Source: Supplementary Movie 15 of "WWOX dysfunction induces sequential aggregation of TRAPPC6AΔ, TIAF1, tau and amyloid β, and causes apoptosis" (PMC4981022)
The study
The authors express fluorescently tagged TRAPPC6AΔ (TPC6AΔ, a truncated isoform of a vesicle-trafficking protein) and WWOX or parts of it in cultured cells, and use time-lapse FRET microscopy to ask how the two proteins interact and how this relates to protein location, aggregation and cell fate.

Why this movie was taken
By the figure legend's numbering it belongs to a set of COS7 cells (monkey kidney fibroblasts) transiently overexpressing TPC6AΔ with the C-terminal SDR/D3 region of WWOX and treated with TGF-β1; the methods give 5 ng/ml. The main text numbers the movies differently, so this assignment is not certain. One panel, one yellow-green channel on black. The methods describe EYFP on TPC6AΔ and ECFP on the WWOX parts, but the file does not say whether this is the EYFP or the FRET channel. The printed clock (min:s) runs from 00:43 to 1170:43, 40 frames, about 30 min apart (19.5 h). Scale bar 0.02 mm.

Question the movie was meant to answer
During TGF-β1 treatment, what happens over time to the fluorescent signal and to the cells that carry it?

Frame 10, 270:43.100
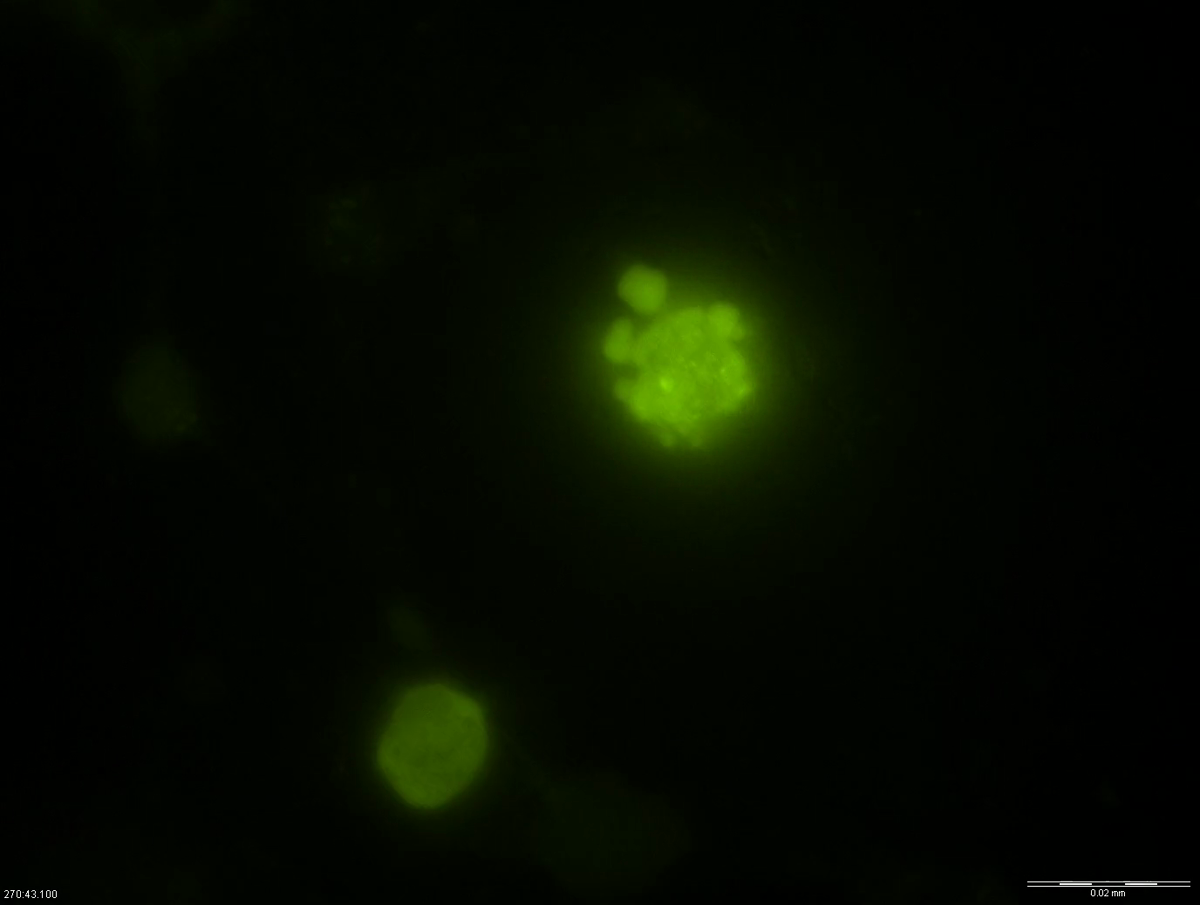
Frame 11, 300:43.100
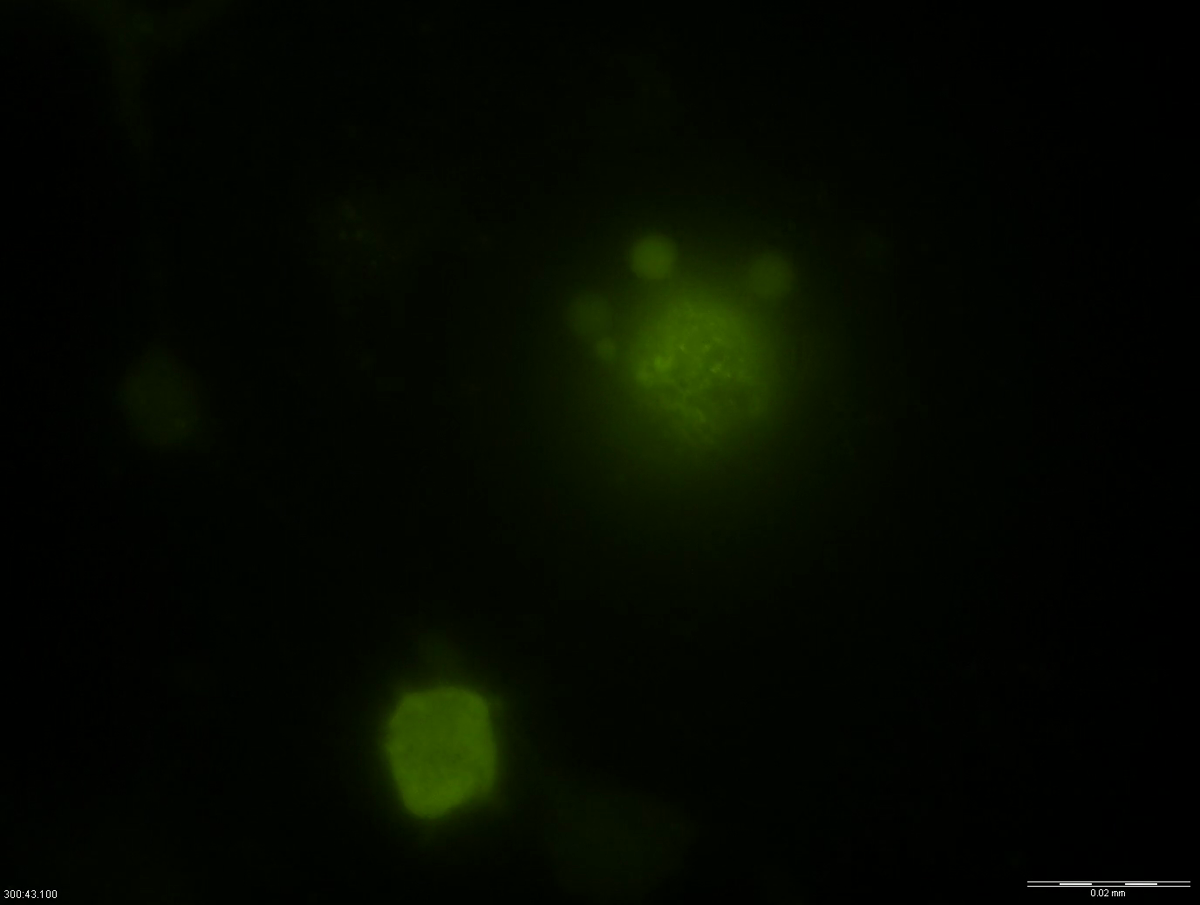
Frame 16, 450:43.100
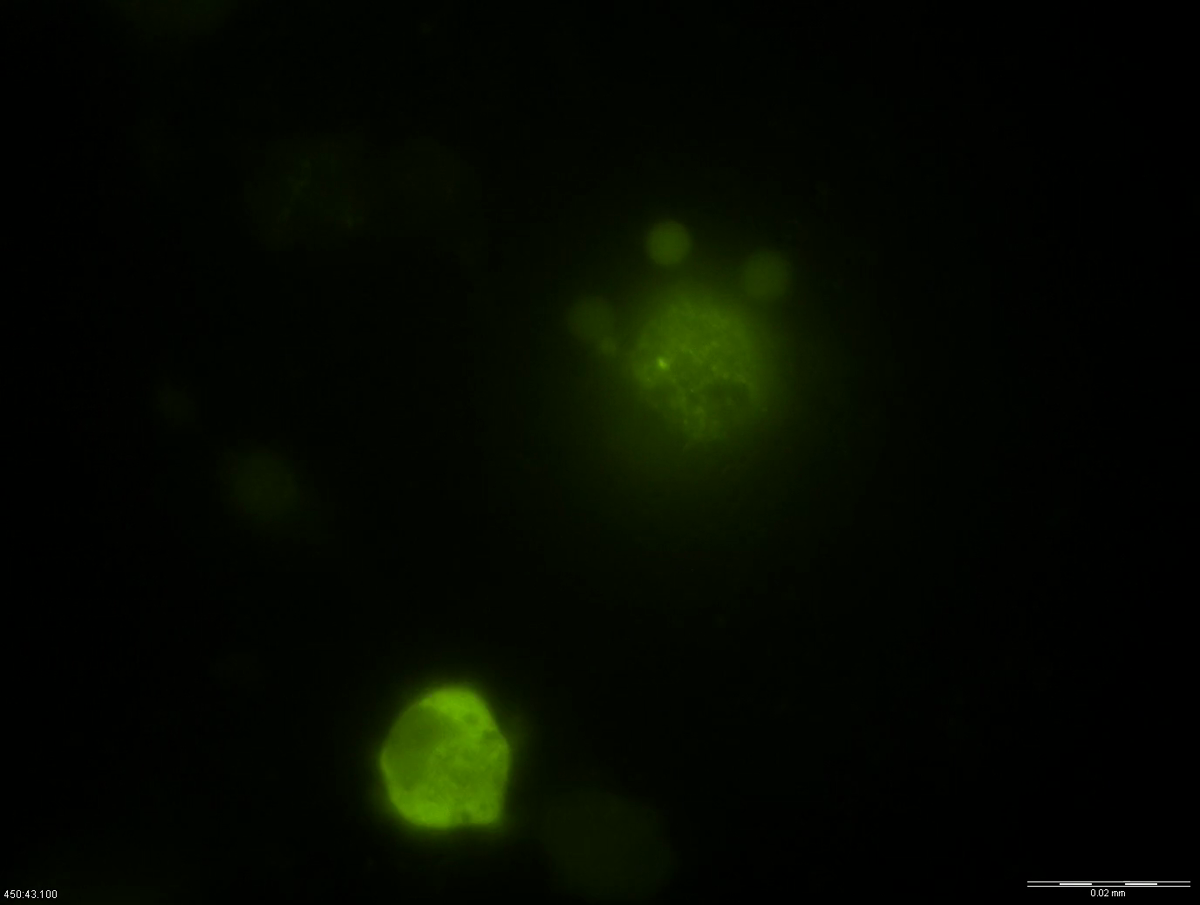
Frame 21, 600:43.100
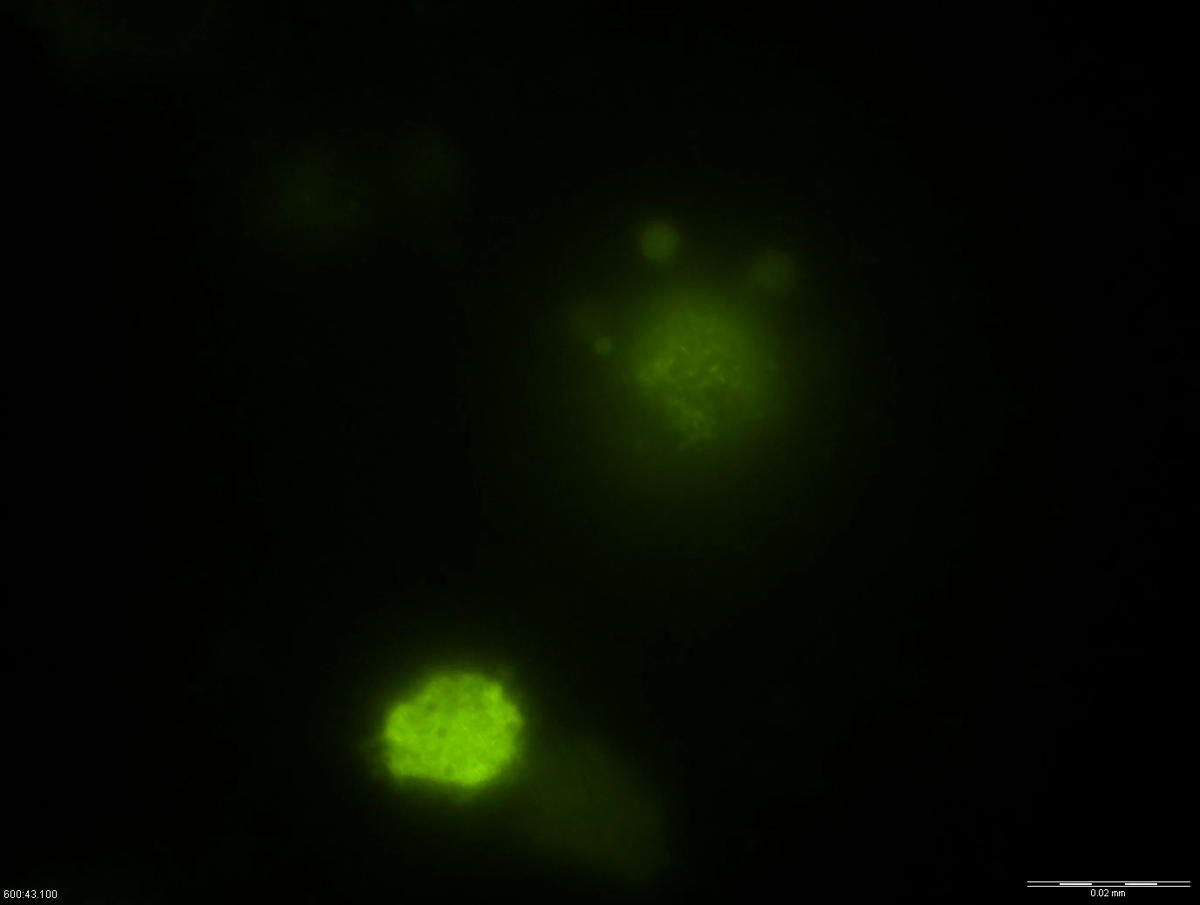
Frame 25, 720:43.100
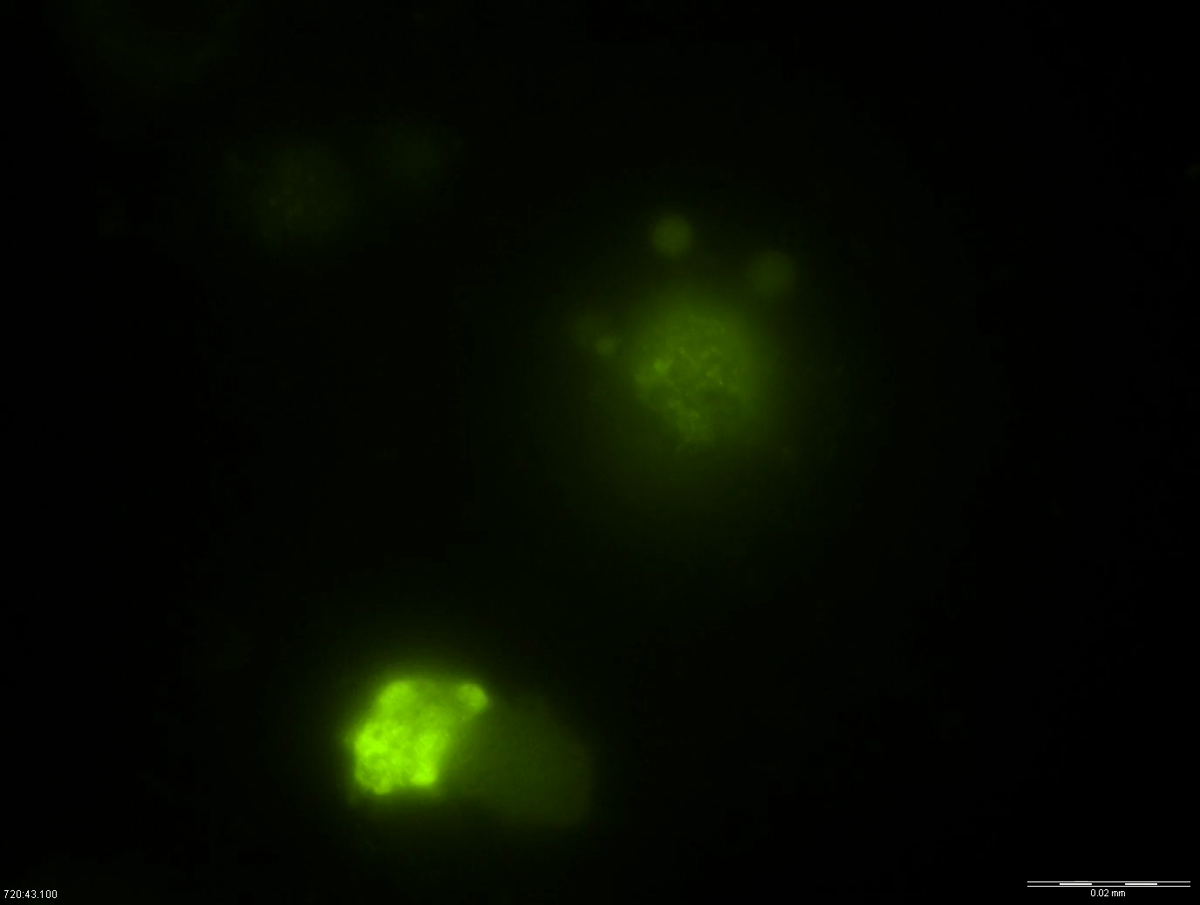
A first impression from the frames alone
Cells in one field leave two different kinds of corpse. The central cell blebs, then loses about half of its brightness within 30 min and leaves a dim mesh with separate spheres. The neighbour breaks into compact bright bodies that keep most of their signal. This suggests lysis (or very rapid secondary necrosis) in one and contained fragmentation in the other. The neighbour is recorded for only about 150 min after break-up, so it could still lyse later.

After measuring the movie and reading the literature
One dying cell bursts, its neighbour breaks up
In one dish, 2 of 4 dying cells that could be followed ended as flat, emptied ghosts and 2 of 4 as refractile fragments, and for the one burst cell that the paper plots, the burst falls in the same half hour as the published drop in 'binding' signal.

No membrane dye, caspase or annexin signal exists in these files, so how the cells die cannot be tested. What can be tested is what happens to shape and to labelled protein. Movies 12, 13 and 14 are the same field in CFP, YFP and brightfield, and Fig 6b shows the central cell.

The central cell rounds by 1 h, blebs at 4-4.5 h, and between frames 10 and 11 its mean FRET-channel brightness falls from 157 to 82. Over wider discs the loss is 32-37%, so 'half' describes brightness, not protein. YFP falls 78 to 47 and CFP from at least 64 to 39 in the same step. Brightfield changes at that frame from a refractile cell to a flat ghost. The neighbour brightens meanwhile and the remnant is then stable, so exposure and bleaching are excluded.

The neighbour breaks up at frames 35-36 and stays refractile to the end. It too loses signal: 21-23% during break-up and 26-37% by frame 40, partly through focus and movement. In amount, the two cells are therefore closer than the first reader wrote; in form they are clearly different.

An almost unlabelled pair makes the same split: one fragmented and refractile for about 240 min, one a ghost between frames 36 and 38, without clear blebs beforehand. In all, 2 of 4 cells followed in this field become ghosts and 2 of 4 fragments. Movie 6 shows one contained cell; no independent movie shows both forms clearly, and no untreated control was opened.

Rupture in the central cell is the best inference. One death course at different delays is simplest; separate routes are possible and untested. That nearly unlabelled cells die, and that particles more than double in the first hour, leaves general stress open as a cause. Sudden loss of a soluble ECFP-EYFP probe in primary and secondary necrosis is already described.

The consequence for Fig 6 rests on one cell. The paper reads the FRETc fall at 5 h as dissociation followed by apoptosis. The fall coincides with rupture, and eye-read bars follow mean FRET brightness (r=0.99) but not FRET/YFP (r=0.10); integrated signal fits less well (r=0.77). Against a pure loss account, FRET/YFP also drops 12% at that step, so some dissociation is not excluded. The '8 hr' column appears to pair 4.5 h single-channel panels with a ghost-stage panel. Display-scaled movies, clipped donor and bars read by eye limit all of this; raw images and a membrane dye would settle it.

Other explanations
1. Same route, different delay: about 55%; not excluded, the movie ends.
2. Different molecular routes: about 20%. For: one fragmented cell stable for about 240 min; one ghost without clear blebbing. Against: the central cell did bleb and shed spheres. No markers.
3. Focus or shape artefact in the central cell: under 5%. Against: in-focus texture, step in three fluorescence channels, ghost at the same frame. For the neighbour, focus clearly does contribute.
4. Bleaching or exposure: under 2%.
5. Dissociation of the proteins (the paper's reading) as main cause of the drop at 5 h: about 15%. Against: directly imaged YFP and CFP fall too. For: the FRET/YFP ratio also falls at that step, 2.01 to 1.76 (-12%), which a partial dissociation would give. But the ratio had already fallen from 3.07 to 2.01 during the claimed binding phase, and clipped CFP prevents a correction.
6. Expression level decides the form: not testable. 2 labelled cells, and an almost unlabelled pair with the same 1:1 split.
7. General stress in the dish causes death: plausible. Refractile particles rise from 382 to 879 objects in the first hour, identity unknown; nearly unlabelled cells die too.

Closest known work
PMC5253725 (opened by passages) is nearest: time-lapse with a soluble ECFP-EYFP caspase probe, where sudden probe release marks necrosis, primary in some cells and secondary in others, on average 45 min to 3 h after caspase activation. Same: loss of both fluorescent proteins marks lysis, mixed fates in one culture. Differs: caspase readout, other cells and drugs. What is left as new: only this instance, and that the paper's FRETc fall coincides with it in 1 cell.
PMC8720079 (opened by passages): GSDME speeds secondary necrosis; release is heterogeneous between cells. Differs: L929, flow cytometry.
PMC6288192 (opened by passages): apoptotic disassembly versus secondary necrosis; no GSDME role in Jurkat and THP-1 cells. Differs: cells, DIC, genetics.
PMC5386674 (opened by passages): same group's bubbling death, one bubble per cell; the central cell has several spheres.
PMC10657445, PMC12697764 (abstract openings only): NINJ1, and GSDME-independent secondary necrosis.

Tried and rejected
Exposure, bleaching, focus and clipping as causes of the central drop: rejected. Frame 40 in a check has a background shift, probably a cell entering the reference area; a 5th-percentile background was used instead. Calling the neighbour's loss gradual: withdrawn, most of it falls at frames 34-36. Calling the sphere 'halved': narrowed, part is lost halo. Counting bright fragments: dropped, the body is partly out of focus. Expression level as predictor: too few cells. Donor-corrected FRET: not possible, CFP is clipped at about 64 through frame 10. Movie 11 as a strict repeat: weak. Search on unnormalised FRET in dying cells: nothing close. Other movie folders were listed in /data that I had not opened; I did not use them.

